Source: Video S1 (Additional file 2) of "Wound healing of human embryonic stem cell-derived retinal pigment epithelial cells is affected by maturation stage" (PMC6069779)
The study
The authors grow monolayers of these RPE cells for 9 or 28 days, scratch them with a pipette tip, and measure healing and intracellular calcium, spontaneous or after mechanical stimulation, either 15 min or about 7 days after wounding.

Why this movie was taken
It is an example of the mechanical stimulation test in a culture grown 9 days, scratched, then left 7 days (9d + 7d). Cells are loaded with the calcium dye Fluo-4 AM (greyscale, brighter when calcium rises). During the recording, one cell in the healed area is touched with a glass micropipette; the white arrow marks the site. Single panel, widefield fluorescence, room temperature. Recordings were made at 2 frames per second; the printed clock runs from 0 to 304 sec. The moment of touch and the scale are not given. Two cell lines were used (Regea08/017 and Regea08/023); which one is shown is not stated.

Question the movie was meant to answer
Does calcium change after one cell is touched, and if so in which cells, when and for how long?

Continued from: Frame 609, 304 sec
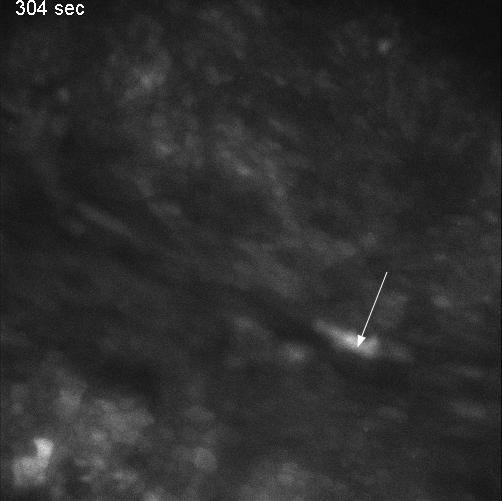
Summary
The healed strip acts as a patchy, mechanically responsive network of cells that also release calcium on their own. Before touch, single cells, including an angular one at the strip's edge and the cell at the touched cell's far tip, raise and clear calcium. At 42 sec the spindle-shaped cell at the arrow floods with calcium, probably through stretch-sensitive channels or a membrane tear. Flank neighbours begin to rise at 44 sec and respond strongly by 45–46 sec. Cells on the opposite flank and across dim gaps join by 48–49 sec, and recruitment continues, ever more slowly, until about 58 sec, reaching about two touched-cell lengths. Released ATP, IP3 passing through gap junctions, or both could carry the signal; both routes are used in a model of the wave in ARPE-19 cells (PMC4466493).

The responders then fire a second pulse on both flanks at about 65–71 sec and many a third, weaker one at about 76–84 sec, before SERCA and plasma membrane pumps probably bring them down by about 95 sec. Later activity is scattered, and much of it comes from the same few cells firing again. The touched cell clears about half of its rise by about 95 sec, then holds a plateau to the end and remains the brightest cell in the strip.

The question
Yes, calcium changes after touch. The touched cell rises at 42 sec and is still raised at 304 sec. A local group around it follows from 44 sec; 46 sec shows the one-sided start, and 64 sec the fading first response as the second pulse begins. Each pulse lasts several seconds, the whole group response under a minute, and the group is near baseline by about 95 sec. Most distant packed cells show no linked response, only slow dimming that suits bleaching.

The movie answers clearly that touch raised calcium and recruited neighbours, but only partly which cells responded. Borders are blurred, the touch time is inferred, later transients are probably spontaneous, and the touched cell's full recovery is not captured. The route of spread is unresolved.

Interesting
First, the touched cell recovers only halfway. Its decline from 66 to 90 sec overlaps its neighbours' recovery; after that it dims no faster than bleaching allows. In the companion recording from an older culture (28d + 7d), the touched cell loses most of its rise within about a minute, so recovery after such a touch is possible. The plateau could mean incomplete membrane repair or impaired pumping. I am confident of the plateau but not of the cause, and two single cells cannot show an effect of culture age. Propidium iodide uptake, removal of external calcium and gentler touch would help separate injury from channel signalling.

Second, the second pulse appears on both flanks within about six seconds, more tightly grouped than the first, without a matching large surge in the touched cell. A shared trigger, such as renewed ATP release or IP3 through gap junctions, is plausible; similar store-refilling times are the alternative. I am confident of the pulse and moderately so of the sharing. Apyrase or gap-junction blockers added after the first pulse would test it.

Third, a few cells are oscillators in their own right. The angular cell fires three pulses about ten seconds apart twice, from 94 and from 237 sec, and a rounded cell fires at 84, 114, 201, 219 and 243 sec. Both the angular cell and a small cell near the packed cells were active before touch, so late activity should not be counted as response without a longer baseline. Recordings without touch, with IP3 receptors or SERCA blocked, would test whether this is intrinsic.

